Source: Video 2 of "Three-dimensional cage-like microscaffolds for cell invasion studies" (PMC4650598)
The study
The authors make microscopic polymer cages on glass by two-photon laser writing and culture human breast cell lines around them, to test how cells of different invasive potential deal with meshes of different pore sizes.

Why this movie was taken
Fixed, stained samples give only a static picture, so living cultures were also filmed. The cells are MDA-MB-231, a human breast adenocarcinoma line derived from a metastatic site, with no chemoattractant and no surface treatment. The cage has the smallest pores (about 3 µm²): four pillars, 10 µm wide and 60 µm high, carry five mesh walls around a space of about 50 × 50 × 50 µm. This is a single bright-field (transmitted light) view without fluorescent markers. Z-stacks with 1 µm steps were recorded; which plane is shown is not stated. The methods give 540 s between frames; the printed clock runs from 0 to about 9 h 51 min. The printed scale bar is 100 µm.

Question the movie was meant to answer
How do living cells behave when they meet the cage, and does the cage itself change shape over time?

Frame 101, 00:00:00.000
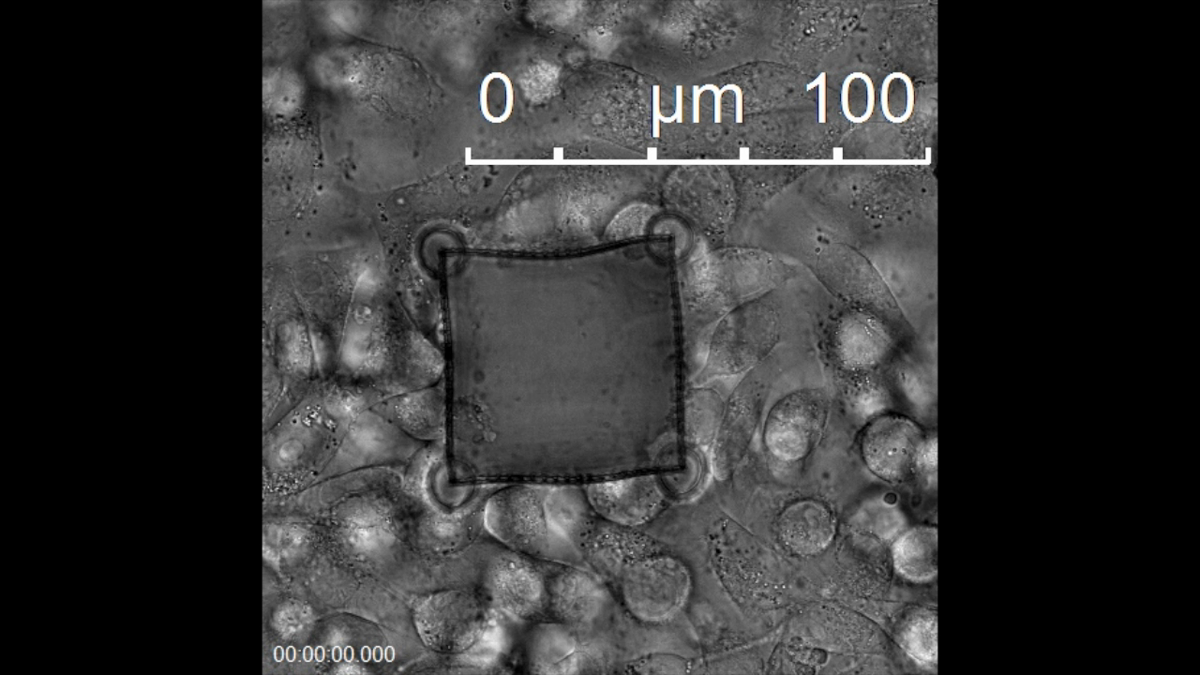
MDA-MB-231 cells are mesenchymal-like breast cancer cells that crawl by pushing out actin-driven protrusions, gripping the substrate through integrins and pulling the body forward by actomyosin contraction. In other confined systems the cytoplasm squeezes through tiny gaps, but the stiff nucleus sets the limit, and pores below roughly 7 µm² usually stop it unless the matrix is digested. Proteases that cut collagen are unlikely to open this synthetic polymer, so pores of about 3 µm² test whether a cell can send only processes through, or somehow bring its whole body in, without a chemical lure. The cage also acts as a mechanical probe, since pulling or pushing cells might bend its walls.

At the start the culture is crowded: spread cells with granular cytoplasm overlap rounded ones, which could be mitotic, weakly attached or lying on neighbours. Cells press against the outside of the walls and crowd the pillars, and some already seem to reach inside. A granular patch about 10 µm across, with small bleb-like bulges, lies just inside one wall, opposite a cell outside. Across the cage, near the far end of the opposite wall, a faint granular process bounded by two converging edges reaches roughly 10-12 µm inward. Both are probably protrusions through the mesh, though fragments or out-of-plane material are possible. The rest of the interior is mostly empty. Some walls already curve slightly, but one frame cannot separate cell force from fabrication or shrinkage.

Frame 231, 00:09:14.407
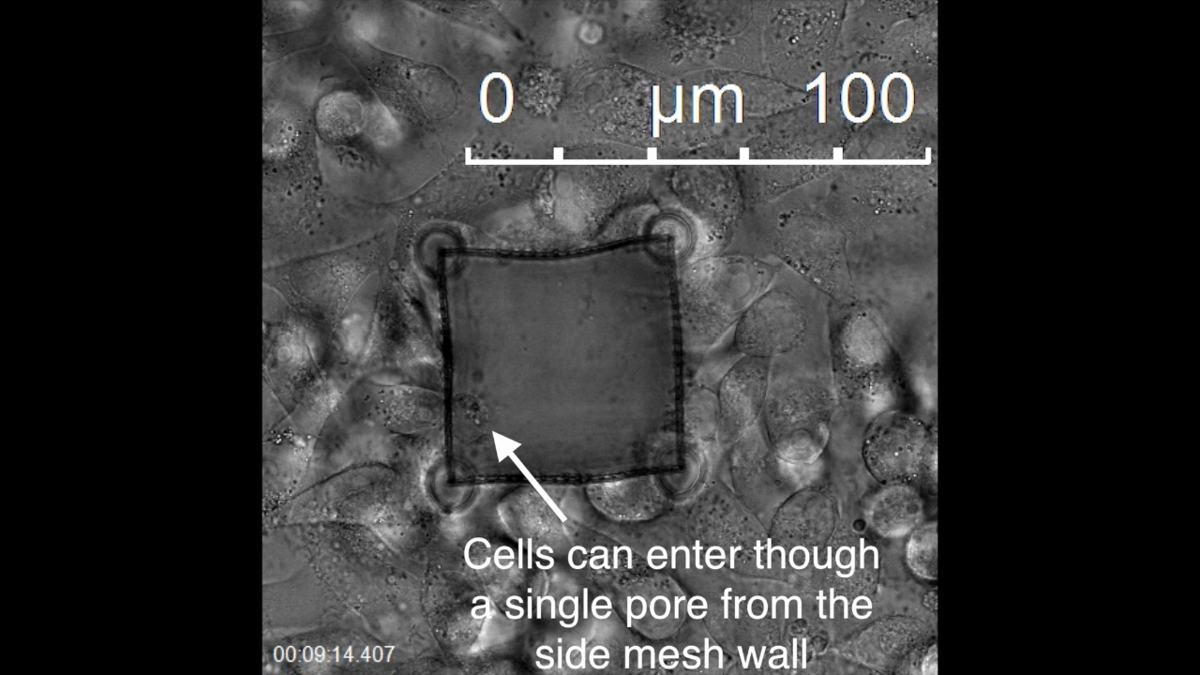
The granular body inside the side wall is probably living cytoplasm that a cell has pushed through the mesh. Over nine minutes it stays in place but changes shape, losing the small bulges at its inner edge and becoming more compact. Directly across the wall, a granular cell lies end-on at the same level, supporting a connection between the two. The authors' label calls this entry through a single pore, but the thin neck cannot be resolved here and no nucleus can be seen crossing, so partial entry is the safer reading. Blebs typically grow and retract within a minute or two, so several cycles could have passed unseen between frames.

Outside, neighbouring cells shift by several micrometres and change shape, consistent with active crawling and actomyosin remodelling, although slight refocusing may contribute. The walls keep nearly the same curves despite this traffic, so any cell forces on them produce no obvious bending over this interval.

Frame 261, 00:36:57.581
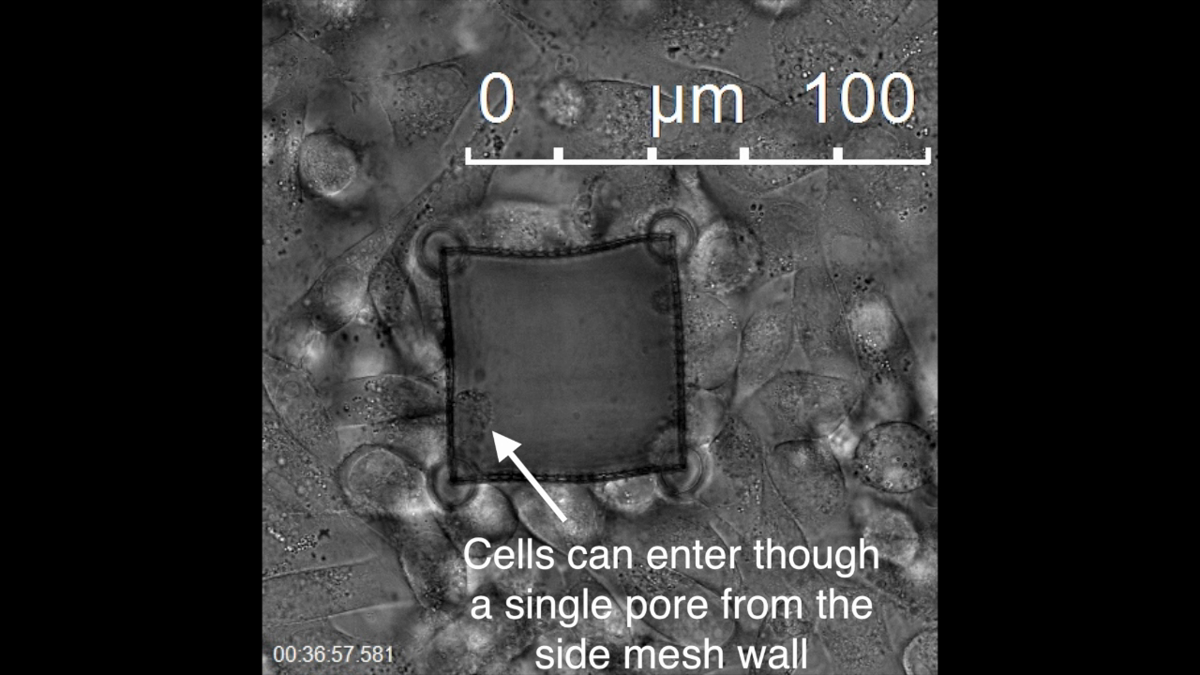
The cell at the side wall keeps a living foothold inside the cage without enlarging it, while a protrusion across the cage fails. Over about 28 minutes the granular body stays near 11 µm along the wall and 8 µm deep, but its granules gather toward the end away from the nearby pillar, so the cytoplasm is probably flowing or being rearranged. The granular cell outside still abuts the same stretch of wall, which fits a shared body with its nucleus left outside, though neither neck nor nucleus is resolved.

Across the cage, the process inside the opposite wall first draws out to a thin tip about 15 µm from the mesh at 00:27, then collapses within nine minutes into a dark granular dome about 5 by 6 µm. Probably its tip adhesions let go and cortical tension pulled the cytoplasm back, perhaps partly through the pore. Outside, cells move and round up against the pillars, yet the walls keep their curves, suggesting that the curvature predates this activity.

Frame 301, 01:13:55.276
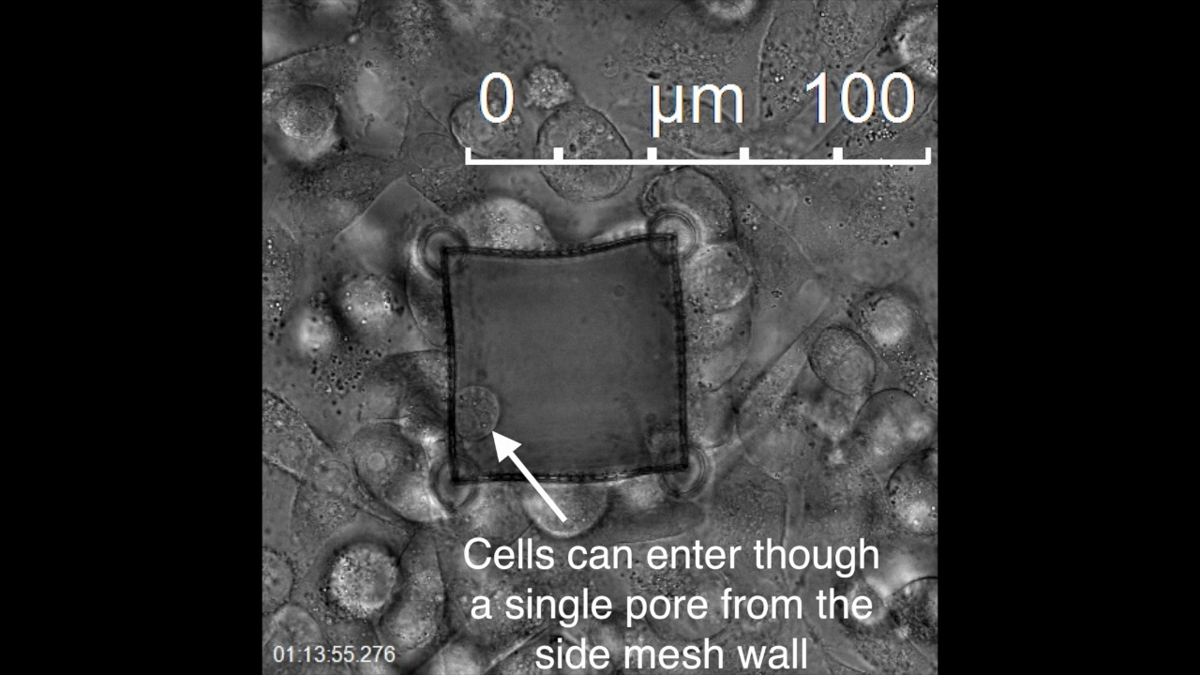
The cell's foothold inside the cage changes from an irregular granular patch against the wall to a smooth dome about 10 by 12 µm. The change is fast: the patch keeps its granular border for most of the interval and gains an even rim only in the last nine minutes. Probably its adhesions to the mesh let go, or cortical contraction outside forced cytosol through the pore and swelled the inner part like a large bleb. The even outline could be mistaken for a whole cell, but no nucleus is seen crossing.

Inside the far end of the opposite wall, the dome left by the collapsed process shrinks frame by frame until only specks remain at 01:13, so that entry has failed. A separate lobed patch lies in the corner directly across from the foothold; it touches a pillar, so part of an outside cell seen around the pillar is an alternative.

Outside, a spread cell rounds up and moves roughly 10 µm away from the cage, so contact with the cage does not commit every neighbour to probing it. The walls keep their curves.

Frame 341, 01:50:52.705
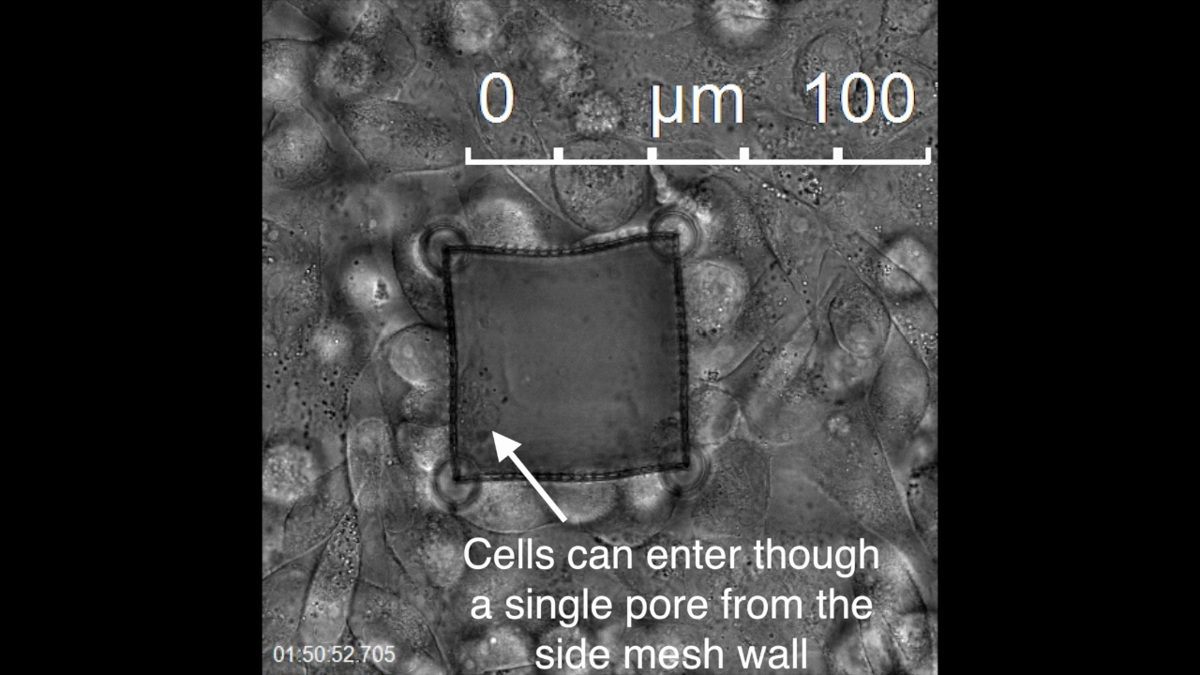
The cell's foothold inside the cage first swells, then flattens into a thin sheet. In the first nine minutes the dome grows from about 12 to 16 µm along the wall and stays smooth until about 01:32. It thus lasts at least 18 minutes, far longer than a typical bleb, so my bleb comparison now looks weak; sustained transfer of cytoplasm through the mesh fits better. By 01:41 its sharp rim has gone, leaving scattered dark granules, and a faint, nearly straight margin appears about 12-14 µm from the wall. By 01:50 that margin is more than 15 µm long. Probably the protrusion re-adhered and spread a lamella ahead of its granules; a persistent margin makes membrane rupture less likely, though a focus shift could contribute. No nucleus can be identified inside.

Outside, a dense cell body still abuts the same stretch of wall, while a neighbour rounds up against the mesh with its nucleus visible and outside. Other cells elongate past the pillar. The walls still show no clear bending, even as the foothold swells and flattens.

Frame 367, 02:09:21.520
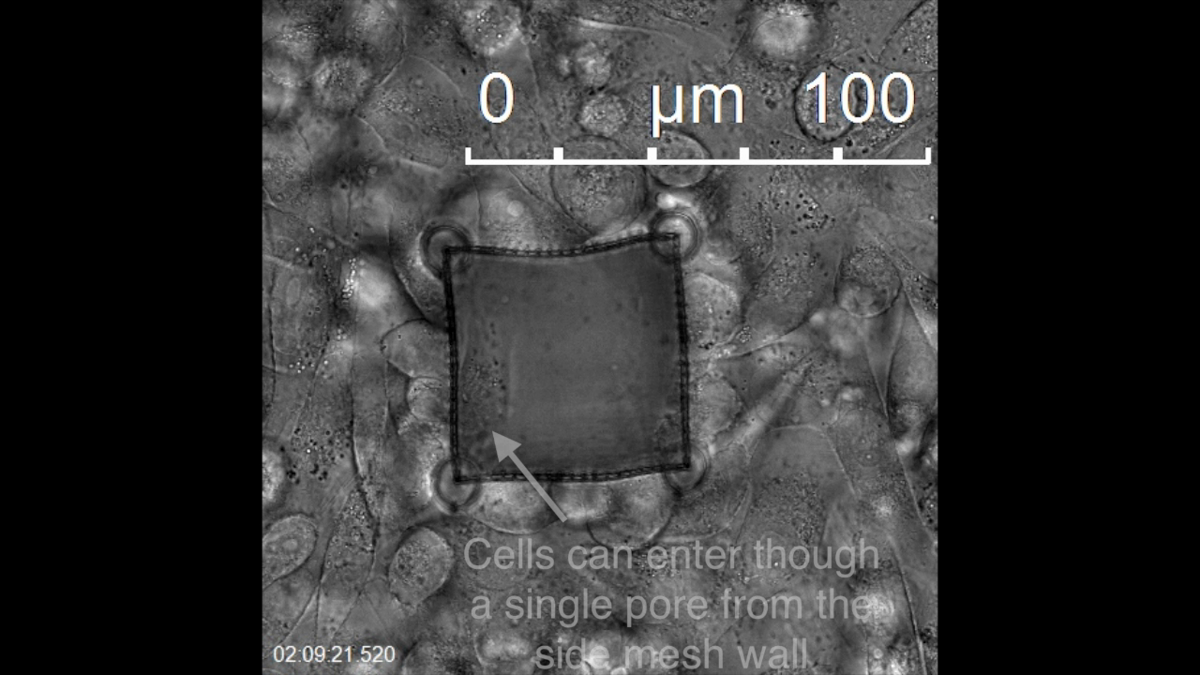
The cell's foothold inside the cage now looks like a thin sheet spreading along the wall, which strengthens re-adhesion and flattening as the fate of the earlier dome. The dark granules do not disperse into the empty space. They stay within about 10 µm of the wall, behind the faint margin at about 12-13 µm, and shift along it, away from the nearer pillar, in a patch about 20 µm long. Probably cytoplasm and organelles are moving within a flattened protrusion, though a focus shift could contribute. No nucleus is visible inside.

In the corner directly across, the lobed granular patch remains visible throughout. It is not the opposite-wall process, which collapsed by 01:13, so it is a separate and longer-lived probe, if it is inside at all.

Outside, an already elongated neighbour narrows into a spindle aimed at the pillar within nine minutes, then shortens from roughly 37 to 29 µm as its far end draws in. This fits front adhesion followed by actomyosin-driven rear retraction. The walls hold their curves, so even this traction produces no visible bending.

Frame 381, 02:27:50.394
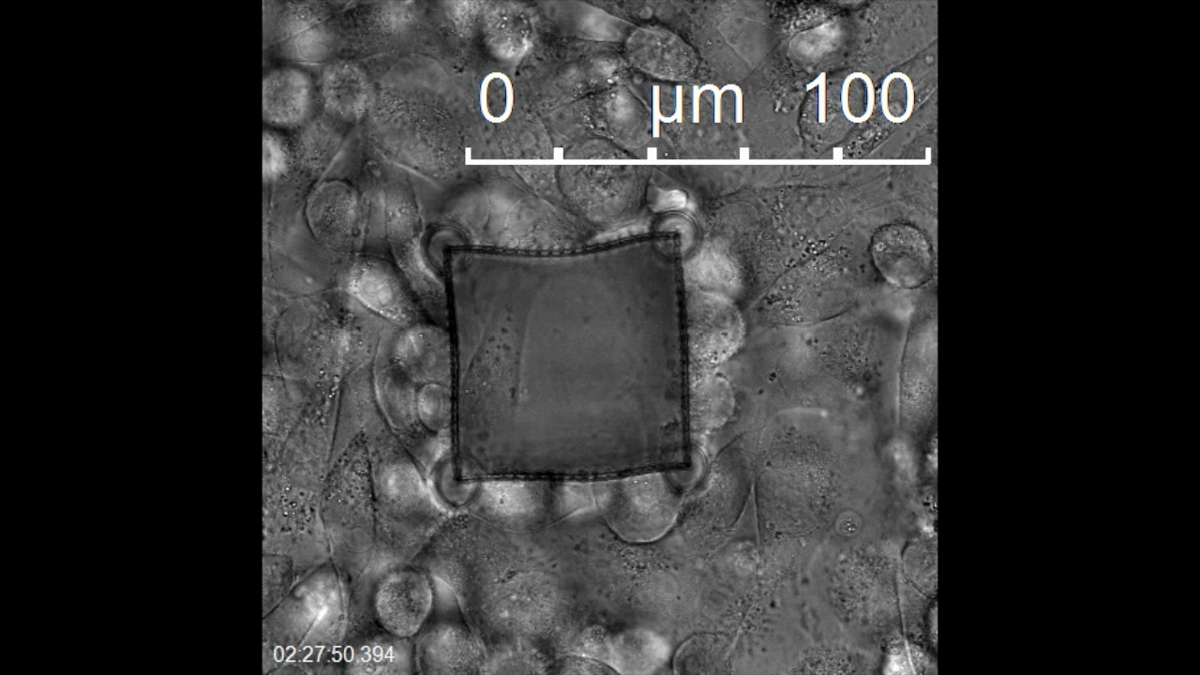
The cell material inside the cage now behaves like an adherent, spreading lamella, strengthening the flattening interpretation. Its inner edge was already faintly visible at about 12 µm from the wall and holds there for nine minutes. It then sharpens, advances to roughly 14–16 µm and lengthens toward the farther pillar, while the granules spread in that direction. Probably actin polymerization and new adhesions extend the front while organelles follow. A second, oblique edge now separates it from part of the wall, so it no longer simply hugs the mesh. It may be gripping the glass floor or the roof mesh, and a cell lying over the roof could look similar. No nucleus is visible inside.

Directly outside, the previously wrinkled body becomes a smooth bulge about 8–10 µm long against the mesh, perhaps a bleb or a nucleus held at the wall. The second protrusion, in the opposite corner, shrinks to a small dark remnant, so it seems less stably anchored. The nearby spindle is gone by 02:18, leaving rounded cells along that wall. The walls keep their curves.

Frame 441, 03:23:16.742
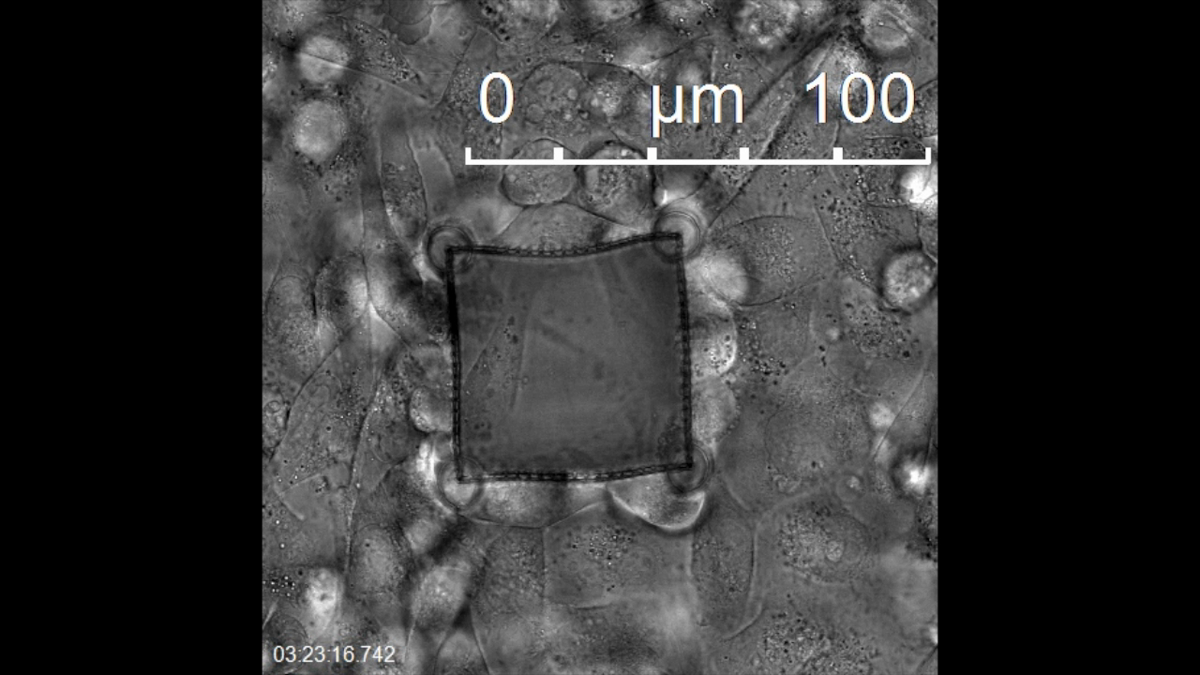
The cell's lamella inside the cage has changed from advancing to holding its ground, probably with actin assembly at the margin balanced by retrograde flow and stable adhesions. Its curved edge and the oblique edge nearer the wall persist for the full 55 minutes, with the front still roughly 13-17 µm from the wall. The organelles do not keep following the front: within nine minutes the granules regroup near the lamella's middle and mostly stay there. From about 03:04 a faint band with two edges reaches inward from the adjoining wall, beside the pillar diagonally opposite the foothold's, and a darker central band lies beyond the lamella. The first is probably another process rooted at the mesh; a cell out of the focal plane is the alternative. No nucleus is identifiable inside.

Against the outer wall, the smooth bulge lasts until at least 02:46, then becomes granular, which argues against an ordinary bleb. A spread neighbour's long taut edge, which ran to the nearby pillar, is lost from it by 02:55, probably through adhesion release. The corner patch returns as a domed outline by 02:46, then turns lobed, so it recurs in the same place. The walls keep their curves through this turnover.

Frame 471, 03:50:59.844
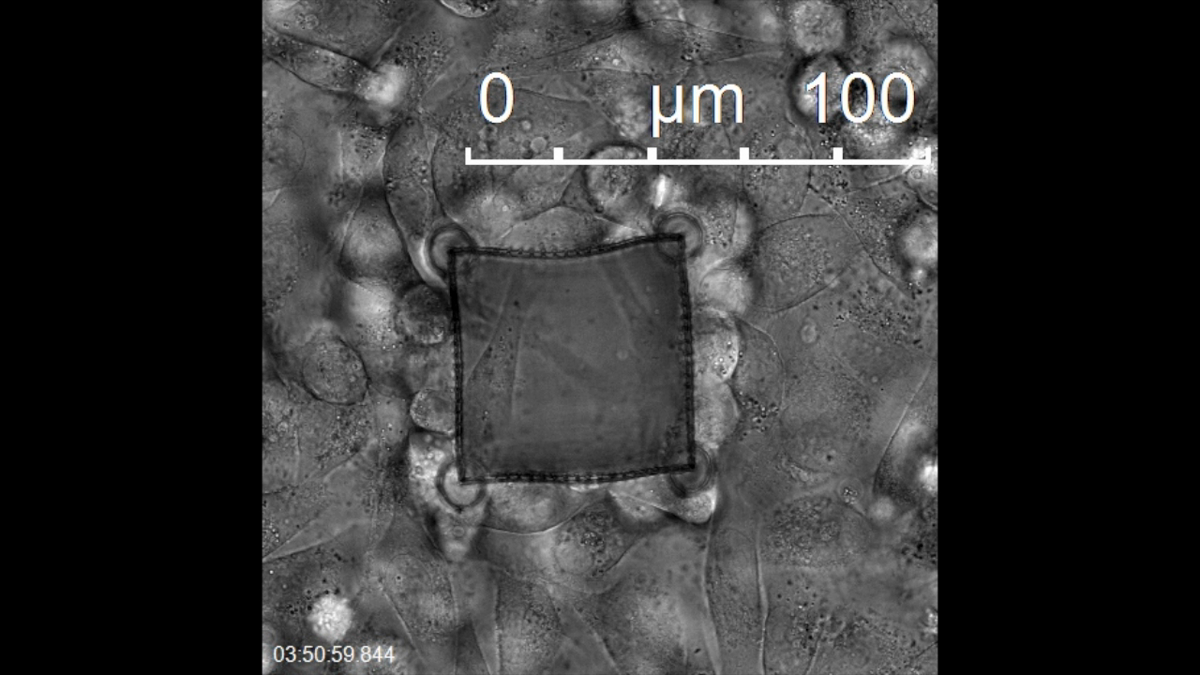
The clearest migration event is a neighbour arriving at the cage. A long cell that stretched roughly 50 µm away from one pillar gathers its granular cytoplasm beside that pillar within nine minutes, loses its far extension, and by 03:41 is a compact body pressed there, roughly 20 µm across. This fits firm adhesion at the front with actomyosin pulling the rear in, as in the earlier spindle. Despite this arrival, the walls keep their curves.

Inside, the lamella's body holds its place and keeps its granules, but its extension toward the farther pillar narrows from about 8 to 5 µm, probably as edge adhesions are lost and tension draws the margins together. Two oblique bands beyond it become clearer. One runs inward from the adjoining wall with its base at the mesh, so it is probably a thin process; the central one has no resolved root, and a cell out of the focal plane remains possible.

Outside the lamella's wall, rounded bodies stay crowded against the mesh; none is seen passing through.

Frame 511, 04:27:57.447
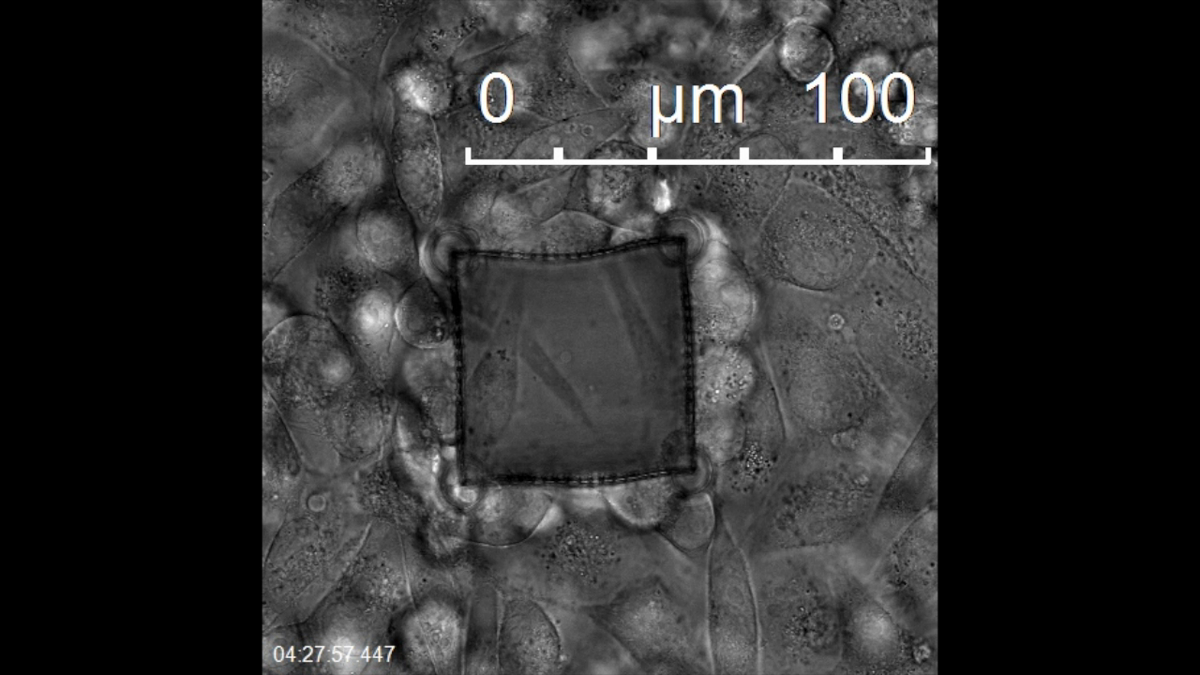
The cell's foothold inside the cage is drawing in from a long lamella to a teardrop. By 04:00 its end near the closer pillar has a rounded margin and its extension toward the farther pillar is only about 4 µm wide. The granular body, about 11 by 24 µm at 04:18, keeps that faint taper at 04:27, as expected if side adhesions are lost while the tip still grips. The pillar rings change at 04:27, so part of its altered outline then is refocusing; no nucleus is identifiable.

The central band sharpens by 04:09 into a tapered spindle roughly 25-30 µm long with a few granules. Faint streaks between the lamella and the wall lie roughly in line with it, so it could be a long process from that wall passing over or under the lamella, although no link is resolved. The band from the adjoining wall stays rooted at the mesh. The corner patch again has a domed outline.

Outside, a large spread cell near another corner shifts several micrometres and becomes more polygonal, its nucleus visible. Rounded neighbours rearrange along the mesh without visibly entering, and the walls keep their curves.

